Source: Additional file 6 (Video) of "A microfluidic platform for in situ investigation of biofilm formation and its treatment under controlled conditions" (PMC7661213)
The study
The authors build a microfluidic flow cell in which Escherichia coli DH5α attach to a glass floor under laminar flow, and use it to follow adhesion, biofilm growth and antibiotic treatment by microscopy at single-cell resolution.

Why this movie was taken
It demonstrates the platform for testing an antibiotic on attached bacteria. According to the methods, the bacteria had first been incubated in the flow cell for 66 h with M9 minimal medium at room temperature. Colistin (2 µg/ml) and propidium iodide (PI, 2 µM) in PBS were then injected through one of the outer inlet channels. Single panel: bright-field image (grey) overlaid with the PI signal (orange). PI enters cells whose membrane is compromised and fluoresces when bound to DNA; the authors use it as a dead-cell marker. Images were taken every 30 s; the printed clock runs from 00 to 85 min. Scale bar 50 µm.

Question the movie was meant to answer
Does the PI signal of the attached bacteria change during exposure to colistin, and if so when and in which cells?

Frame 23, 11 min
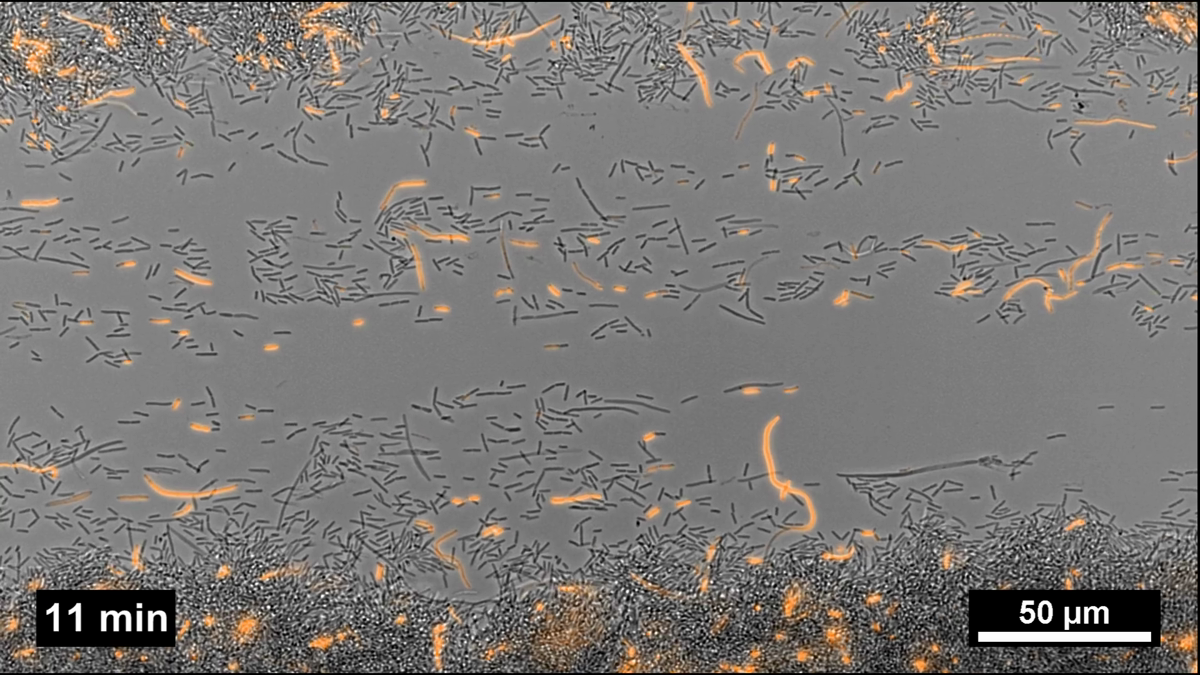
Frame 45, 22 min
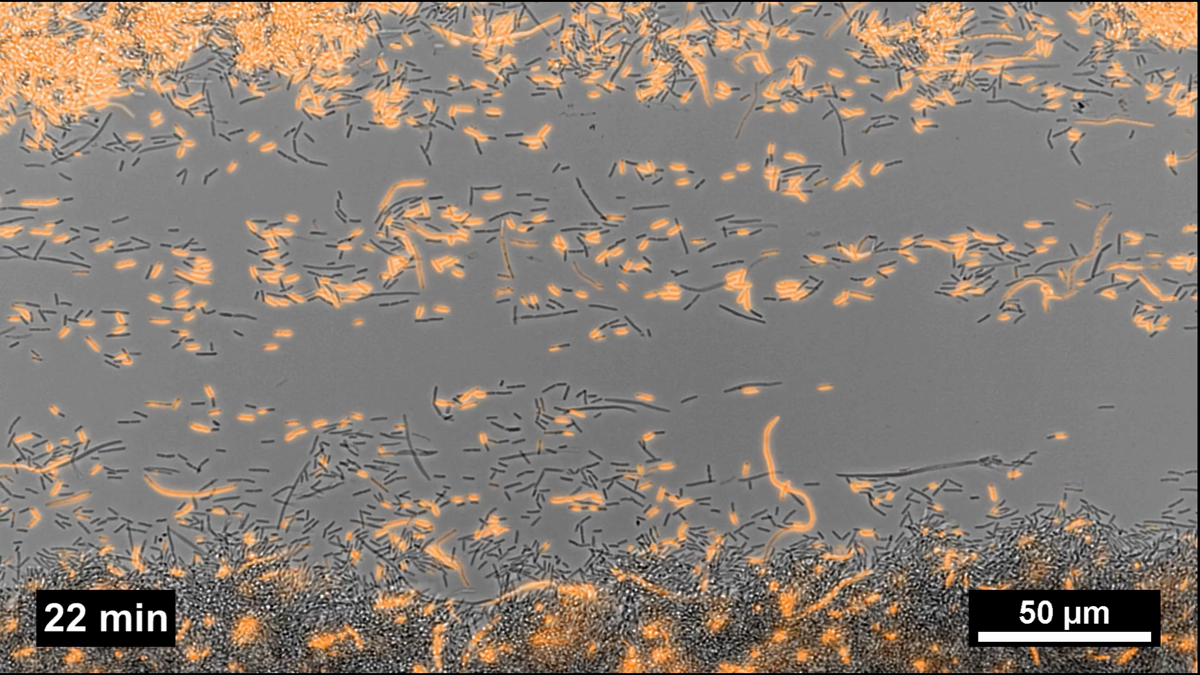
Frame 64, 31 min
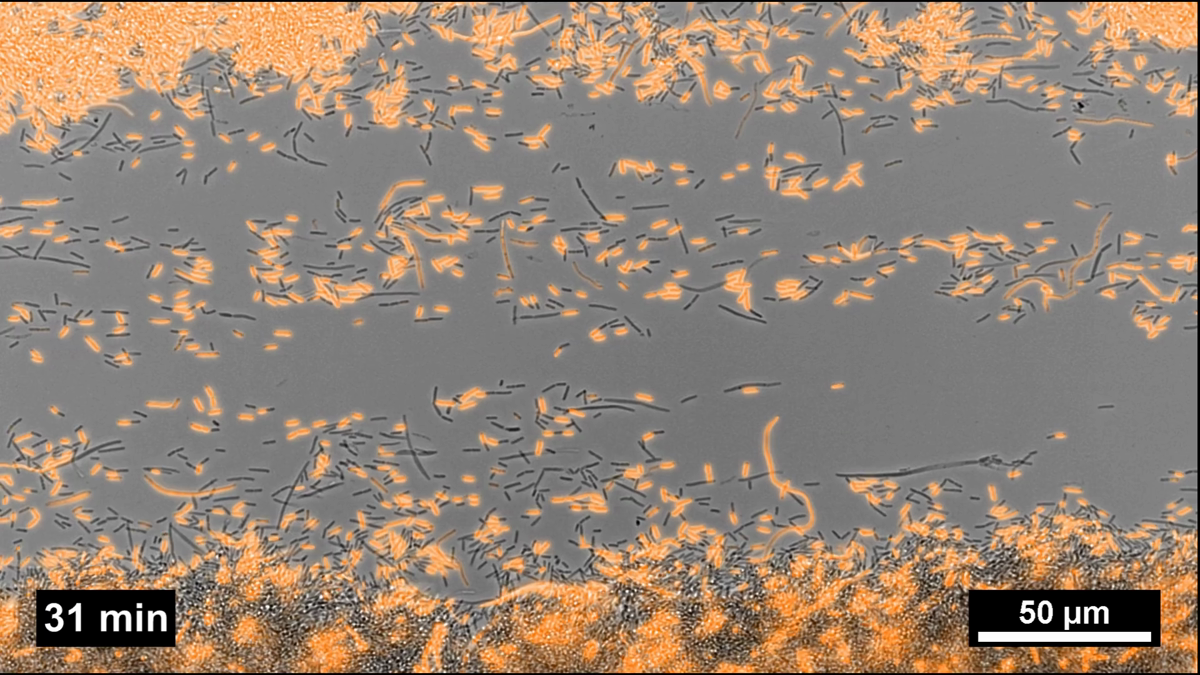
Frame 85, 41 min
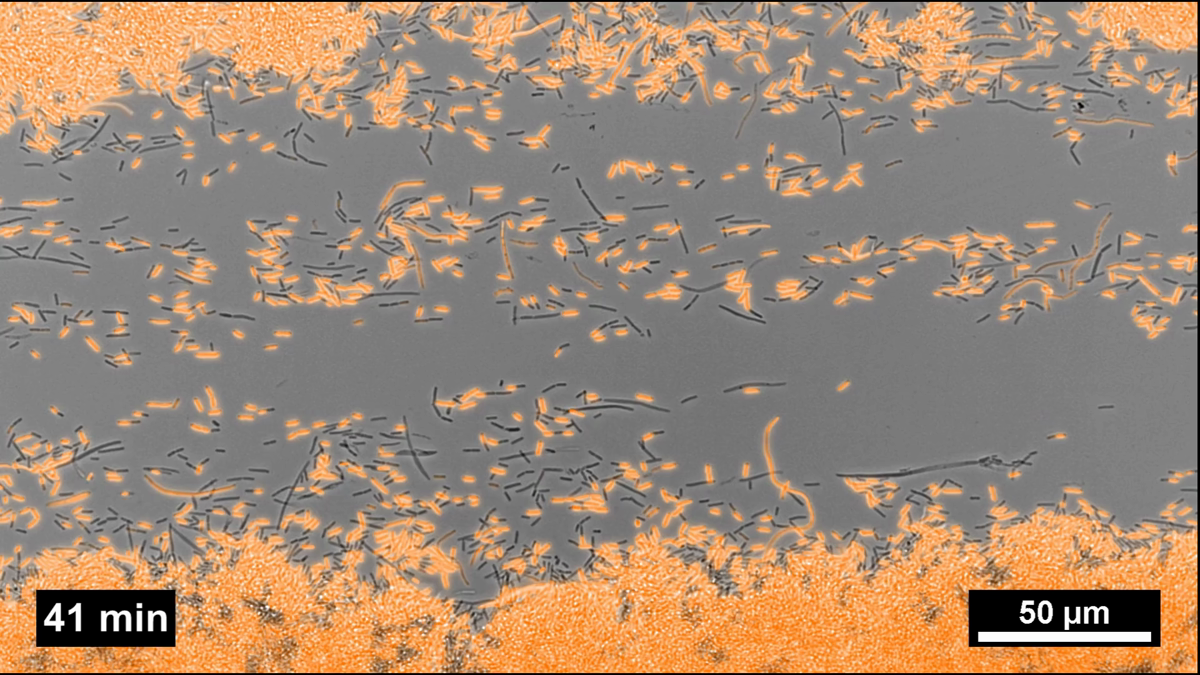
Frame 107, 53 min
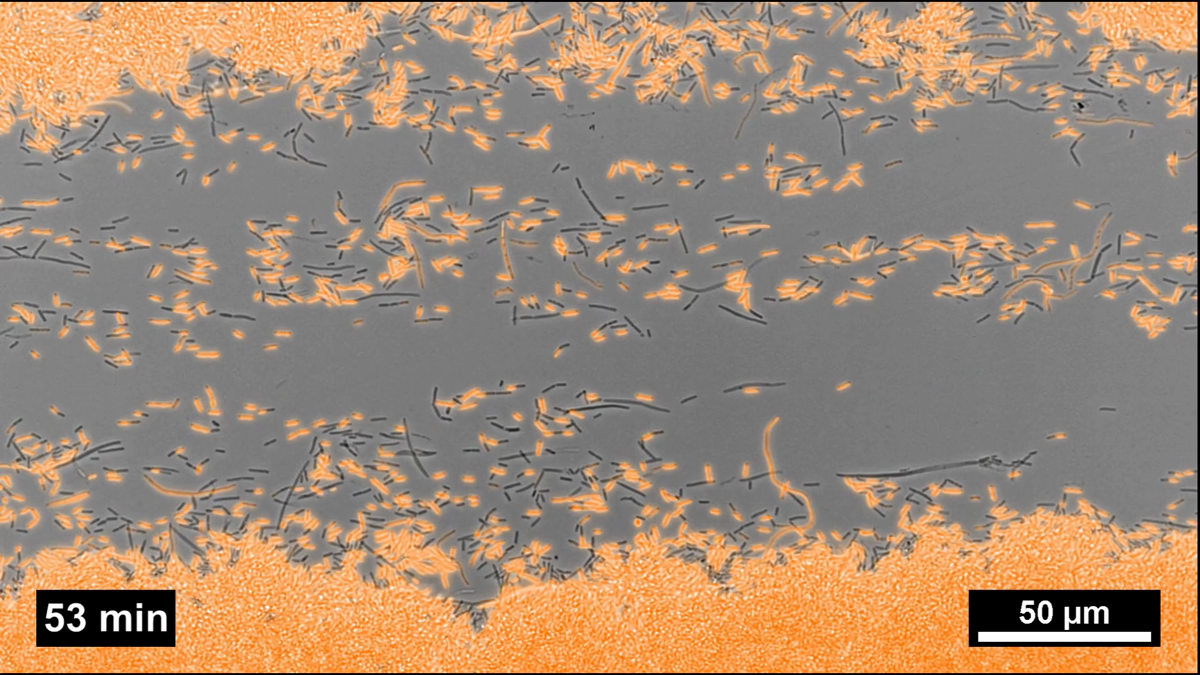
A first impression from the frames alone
Membrane failure splits into two schedules about 10 min apart, and the split falls near a cell-free lane. At 17 to 19 min (frames 35-39) the middle band is heavily PI-labelled, while exposed rods just across the bare lane, a few tens of µm away, are mostly unlabelled. These then fail with the lower community. Sparse and dense cells share the schedule of their side. Small molecules normally cross tens of µm of open liquid in seconds to tens of seconds, so simple diffusion delay should not give a 10 min lag. This needs a lasting concentration difference (side-by-side laminar streams), a sink of colistin-binding cells, or a difference in physiology set up during the 66 h of growth. The bare lane might mark an old stream boundary, which is a guess.

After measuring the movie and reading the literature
Antibiotic damage reaches one side of field later
In one antibiotic movie, scattered bacteria on one side let in the death dye about 6 min later than those on the other side, and crowded ones about 16 min later; the delay looks gradual rather than a jump at the empty lane, although too few cells border the lane to rule out a jump.

Colistin damages the bacterial envelope, and propidium iodide (PI) then lights the cell. In this single movie the upper half of the field lights before the lower half. By 19.5 min, 66 of 258 sparse upper rods had labelled but only 14 of 177 sparse lower rods. Among responders the medians are 17.5 (n=100) and 23.5 min (n=49), p=2e-5; the lag lies between 3 and 10.5 min. The crowded communities differ by about 16 min. Counting orange area without segmenting cells gives the same order.

The first reader's two schedules split by the bare lane are not established. Rods within 15 um of it start at 21.0 (n=15) and 21.75 min (n=16), and labelled counts by 19.5 min on wider banks, 9/51 and 8/72, do not differ (p=0.43). Yet the interval for the difference runs from -3 to +10 min, so a step is not excluded. Between 60 and 150 um onset prefers a line, but the speed at which a cell fills with dye prefers a step at the lane, and sparse rods over a wider range do not choose between models. Over the whole field the best simple description is flat near 17 min, then a climb to 35 min, starting somewhere between 85 and 130 um. Sparse and dense cells share timing above, not below.

The cause is inferred, not seen. Objects that label early start at 2.5 min on both sides, so the solution was not 10 min late. Drug entered by one outer inlet and the drawing shows a second stream beside it, so a lasting difference in colistin exposure is my leading guess, at about 55%. Slower dye filling below fits. Three results do not: final dye signal is equal on the two sides, cells just above the lane start late yet fill fast, and the drawing places all the bacteria within the drug stream. Depletion by the large lower community cannot be separated from position. Cell state is a strong rival: polymyxin killing depends on metabolism, starved cells respond late to a related peptide, and most sparse rods here never pass the labelling test.

The paper prints the asymmetry in Fig. 5 without describing it, and gives no flow rate for this step. Growth movies and Fig. 3 show bare strips without any drug, so the lane needs no stream boundary. Graded delay across laminar streams is known in animal cells. What remains is a modest caution: measure exposure at the field. A tracer plus an inlet swap would decide.

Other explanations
1) Sink in the lower community (about 25%, within the supply total). For: onset rises with density below (rho 0.41). Against: none above, even in the top community (rho 0.01, n=191). Lower rods outside the community (n=94): distance to its edge gives partial r 0.10 (p=0.36), depth 0.18 (p=0.09): inconclusive. Depth and density are confounded below (partials 0.12 and 0.14).
2) Physiology set in 66 h growth, or nutrient present during treatment (about 30%). For: polymyxin B killing of stationary E. coli needs a carbon source and lags 15 min; starved cells respond about 5 min later to LL37; many sparse rods never label; onset and rise time decouple. Against: sparse and dense upper cells, likely fed differently, share timing. No measurement here tests cell state.
3) Two discrete domains split at the lane (about 10%, as a pattern, compatible with any cause). For: rise-time step, mixed-sample step terms. Against: onset on the banks similar, 60-150 um onset prefers a line.
4) Late arrival of solution (<5%): early objects start at 2.5 min on both sides.
5) Display, focus or segmentation artefact (about 5% for the lag): tile count agrees; drift and background steady. Rise time is more exposed, as the overlay may be clipped and neighbour glow leaks in.

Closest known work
All opened in part, by keyword passages.
PMC13302910, nearest: side-by-side laminar streams; exposed cells respond at about 50 min, those near the interface at about 100 min, far cells later. Same: graded delay across the channel. Differs: TNF and NF-kB in animal cells.
PMC6298785: E. coli absorb LL37 and spare neighbours. Differs: no lateral front.
PMC11774018: starved E. coli about 5 min later to LL37. Differs: no spatial pattern.
PMC12578643: polymyxin B killing needs metabolism. Differs: no surface community.
PMC4762895: colistin and PI on P. aeruginosa flow-chamber biofilm, survivors at the substratum. Differs: species, no lateral lag.
Left as new: only the measured lateral PI-onset lag under colistin in one field of attached E. coli. Searches limited.

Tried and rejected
Density alone (AIC 2889 vs step 2654, all 551). Wave along the flow axis: none. Late dye arrival: same early start. Distance to lower edge: inconclusive. Simple threshold onset dropped: late false onsets, probably neighbour glow. Step at the lane: unnecessary for onset, not excluded; kept for rise time. My earlier statements that a step was rejected and that upper-bank n was 14 are corrected here (one boundary object). First sandbox run ended in a memory error after its main prints.

